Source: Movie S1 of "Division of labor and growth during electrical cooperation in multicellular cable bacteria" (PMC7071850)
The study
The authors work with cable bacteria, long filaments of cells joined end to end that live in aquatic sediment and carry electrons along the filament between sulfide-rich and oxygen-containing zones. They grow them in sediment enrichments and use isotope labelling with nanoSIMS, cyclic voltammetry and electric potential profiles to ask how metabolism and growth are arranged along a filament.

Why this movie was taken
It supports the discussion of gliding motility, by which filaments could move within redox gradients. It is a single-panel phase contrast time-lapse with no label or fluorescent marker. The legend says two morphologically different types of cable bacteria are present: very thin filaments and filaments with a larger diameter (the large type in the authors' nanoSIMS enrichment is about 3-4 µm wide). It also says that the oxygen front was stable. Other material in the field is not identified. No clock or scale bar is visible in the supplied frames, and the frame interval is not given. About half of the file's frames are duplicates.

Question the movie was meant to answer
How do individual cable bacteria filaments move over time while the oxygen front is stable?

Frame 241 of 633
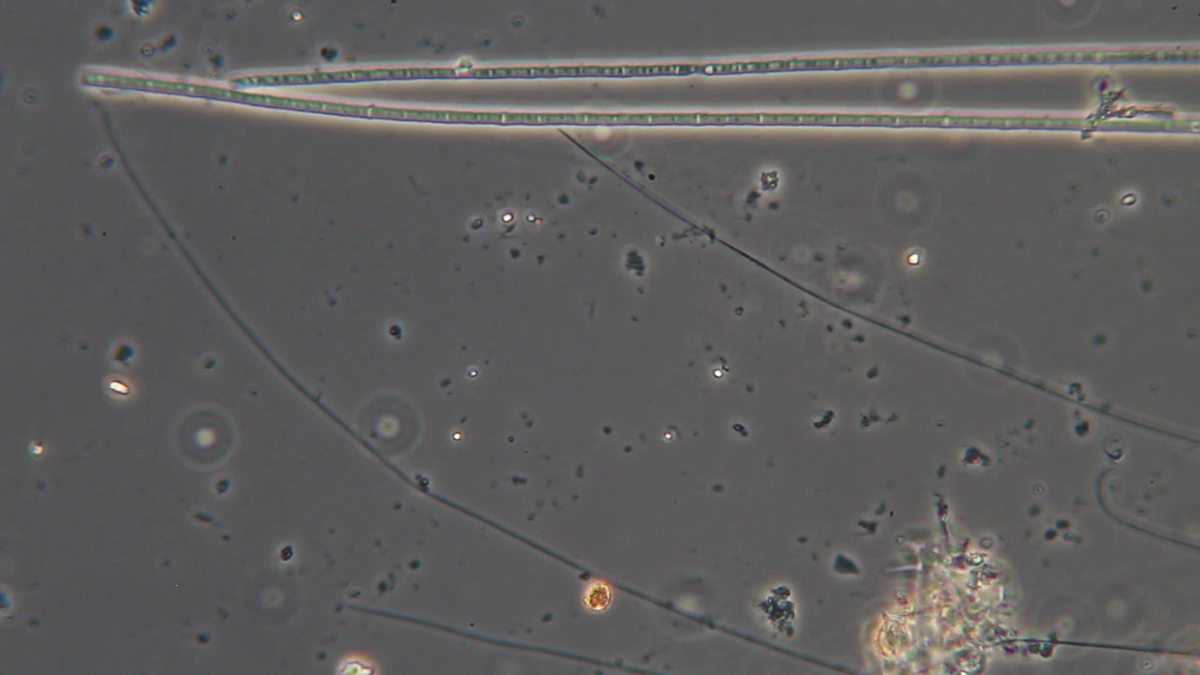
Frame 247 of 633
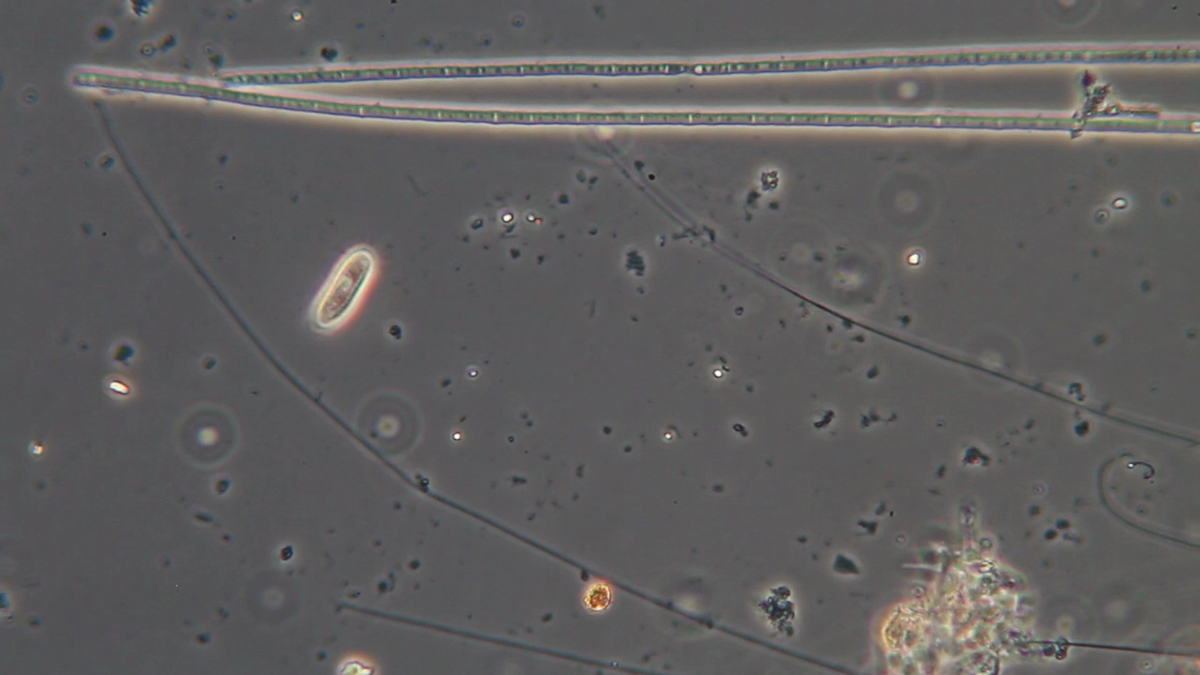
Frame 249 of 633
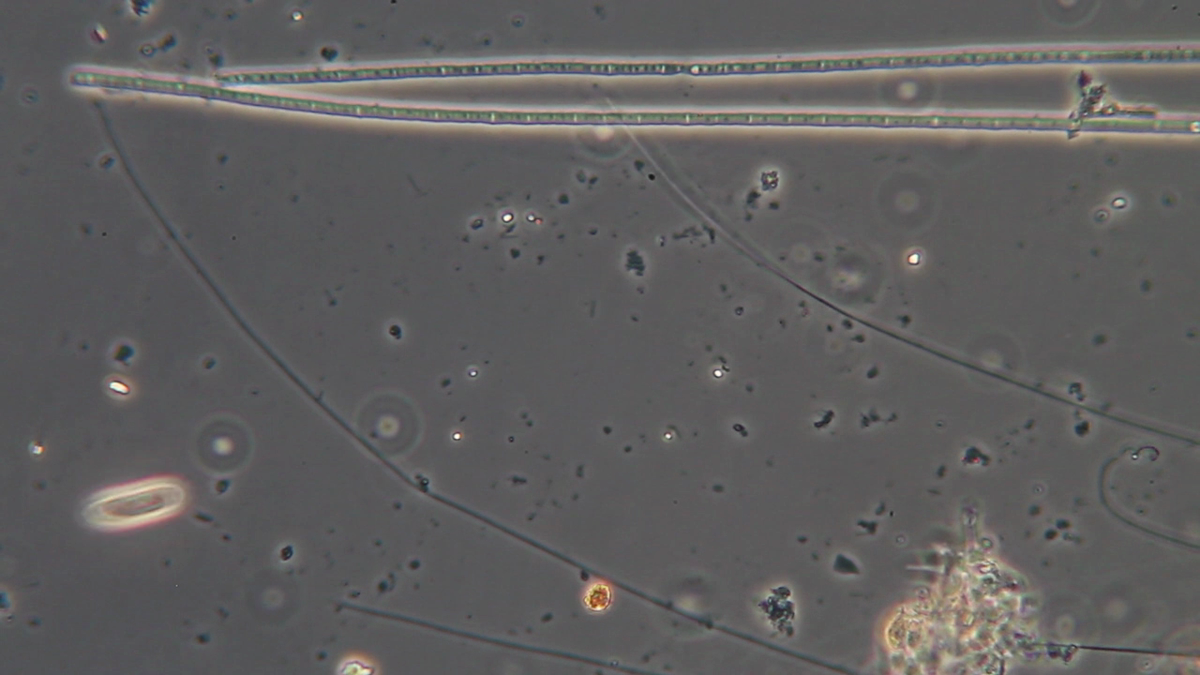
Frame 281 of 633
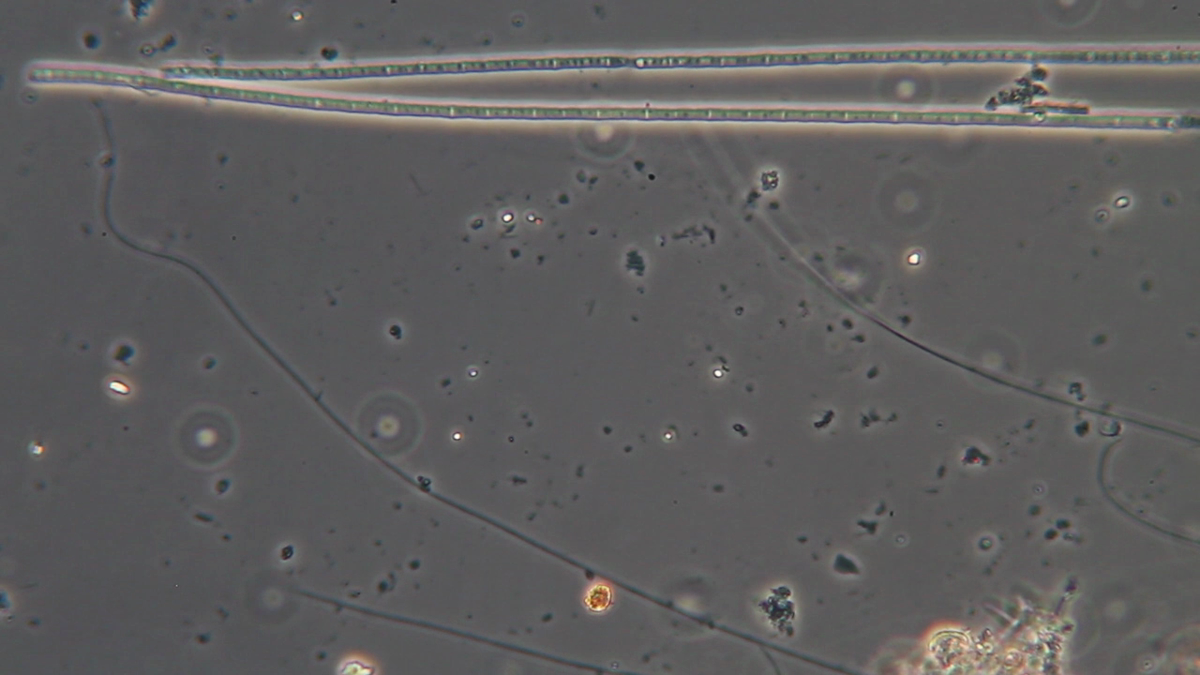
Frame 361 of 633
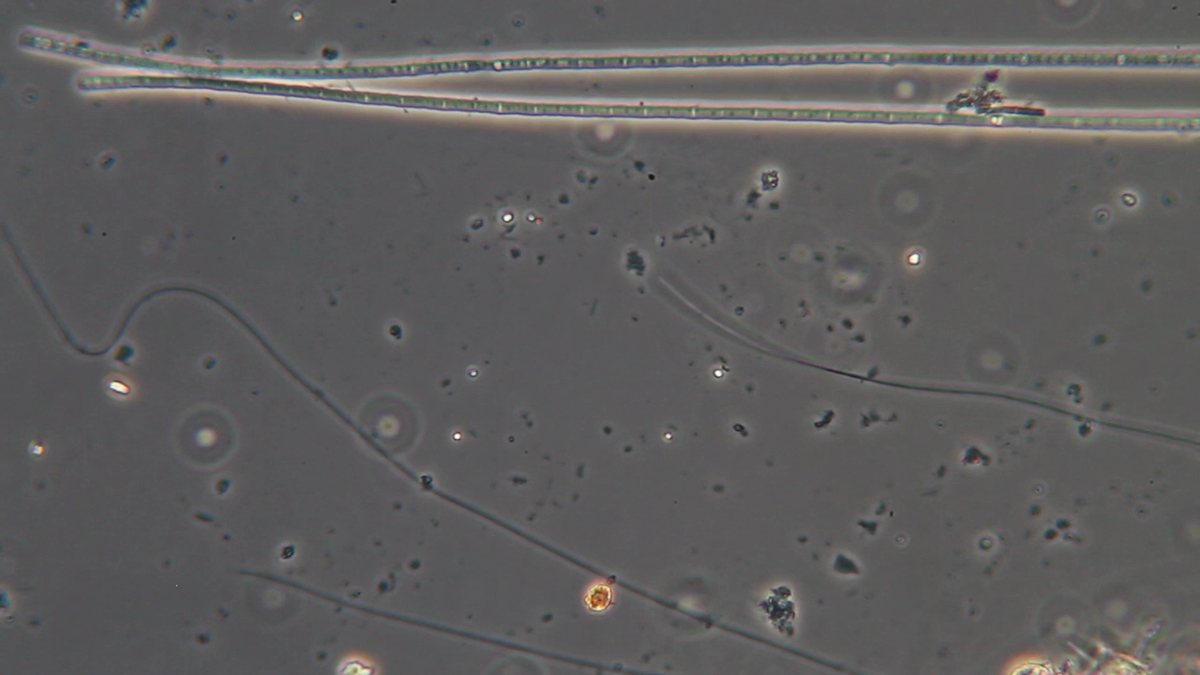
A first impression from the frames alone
The same filament moves the same debris in opposite relative directions during two forward runs. During the first forward run (about 217-289) the clump advances clearly farther than the chain carrying it, and somewhat farther than the neighbouring filament too, so neither simple riding nor transfer to the neighbour explains it. During withdrawal (361-542) it moves back far less than the chain. After the chain turns forward again (560-633) the clump stays put or edges backward. The last two phases fit a slime layer that stays roughly still while cells slide through it. The first does not: debris outruns the cells. That may mean a surface conveyor whose direction is not fixed to the gliding direction, local patches driving in opposite directions, or a hidden thin filament pulling the clump. The early notes treat this only as transport by slime and do not single out the switch of polarity.

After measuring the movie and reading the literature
Cargo slides both ways on one gliding filament
On one gliding cable bacterium, two of three tracked pieces of debris moved towards its tip faster than the cells beneath them at some time, and two of three lagged behind during the first advance, so debris on this filament was not simply carried along; what moves it is untested.

First, what could not be tested: one filament in one movie, with no clock, scale, beads or slime label. The cause of the motion is therefore untested.

Cable bacteria glide, but how they push themselves along is not established in anything I read. Objects stuck to the surface are a natural probe. I measured three of them against the septum marks of the lower large filament.

The first reader's main point holds. During the first advance the debris clump moves towards the tip faster than the cells under it in all three segments: 95 against 60 px, 87 against 52, 72 against 12. Stage drift is negligible. The clump outruns before it visibly touches the neighbouring filament, beats that filament in two segments and is slower in the third. Its net displacement does equal the neighbour's, so dragging after contact may contribute.

Two small particles add to this. P stays almost fixed in the field while the filament slides 253 px past it, parks on a septum, then runs 62 px towards the tip while the filament moves 10. Q lags throughout. So two of three objects outran the cells at some time, and two of three lagged. From 203 to 235 the clump outran while P lagged. A single stationary slime layer cannot do this. Against a tidy story, some specks ride without slip, Q never reversed, and a thin filament crosses P just as it starts to catch up, though none is seen there later.

At 351-353 the lower filament recoils by 26-37 px while its neighbour carries on; clump and P recoil with it. On short times the cargo is held by the filament, not the glass.

The reader's polarity switch needs narrowing. In the filament's frame the clump goes towards the tip during both the first advance and the withdrawal. It goes the other way only in the second advance, where 557-577 is clean and measured mostly by eye; from about 581 the filaments cross. P shows a change of direction better.

I favour bidirectional, locally switching surface transport (inferred, about 50%), with locally moving slime the main rival (30%). The nearest paper I opened describes Flavobacterium adhesin foci overtaking one another along the cell; slime tubes are known in cyanobacteria. What is left as new is the same kind of behaviour on one cable bacterium. The source passages read report only the reversal. The 2016 motility paper could not be found and may already report this. Beads on isolated filaments would test it.

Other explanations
1. Slime flowing or extruded locally, elsewhere stuck to the glass (30%). For: early P and Q are nearly fixed in the lab, as in a stationary slime tube; EPS trails are reported for cable bacteria. Against: a wholly stationary tube cannot make 2 of 3 objects outrun the cells. Moving slime is not excluded.

2. Neighbour filament drags the clump (about 8% as the whole cause; probably contributes after 259-271). For: the clump bridges both filaments up to 351 and its net displacement equals the neighbour's. Against: segments disagree, outrunning precedes visible contact, and P outran with no neighbour contact.

3. Unseen thread or thin filament (about 9%). None seen on the clump, but out-of-focus or sub-resolution threads cannot be excluded, and one thin filament crosses P at 253-265. No thin filament is visible at P at 295-335, when it outran most.

4. Apparent slip from rotation of an irregular clump or tracking error (3%). Clump slip exceeds 100 px over the first run, and blob, rod end and upper lump agree in direction and roughly in size.

5. Late contact with the other filament: real from about 581, so most of the reader's last phase cannot be used.

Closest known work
Nearest opened: PMC9870892 (passages). Flavobacterium johnsoniae SprB adhesin foci move at different speeds and overtake one another, also on filamentous cells; helical loop, multi-lane model. Same: surface items move independently along a gliding cell. Differs: labelled adhesin in a Bacteroidetes. Left as new: the same sort of independent cargo motion on a cable bacterium, in one filament.
- PMC12286601 (passages): filamentous cyanobacterium, tubular slime fixed relative to filament movement, rotation coupled to translation. Could explain lagging cargo; no outrunning in the passages read.
- PMC12449579 (passages): cable bacteria gliding along EPS trails; no cargo transport in the passages read.
- PMC11178357 (passages): forces in gliding cyanobacteria favour adhesion over slime extrusion; no cargo tracking in the passages read.
- PMC11774119 (passages): cable bacteria methods review, motility section; no cargo transport in the passages read.
- PMC8986121 (opened for bead words, no match); PMC12239597 (abstract only): adhesin conveyor.
- Bjerg 2016, motility of cable bacteria: not found, so not tested; the likeliest place for an earlier report. From memory only: beads moving both ways on gliding bacteria, including filamentous ones, are long known.

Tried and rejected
- Clump just rides the chain: rejected, more than 100 px slip.
- Stage drift: rejected.
- Time cut at 353: rejected, the neighbour advances normally.
- Neighbour as sole driver: disfavoured by segment speeds and by P, although the net displacements match.
- One stationary slime tube: rejected by outrunning in 2 of 3 objects.
- 581-633 as proof of reversed direction: rejected, filaments cross and traces fail.
- Measurement problems: the chain step at 351-353 first came out as a false -6 px (r 0.19), re-measured; lump templates after 440 were unstable; the automatic follower lost P near 301, so windowed positions were used; P jitters by about 10 px; the leading-blob template correlated only 0.42-0.65 at the ends of its range.
- Against the reading: Q never reversed, some specks do not slip, and a thin filament crosses P as it starts to catch up.

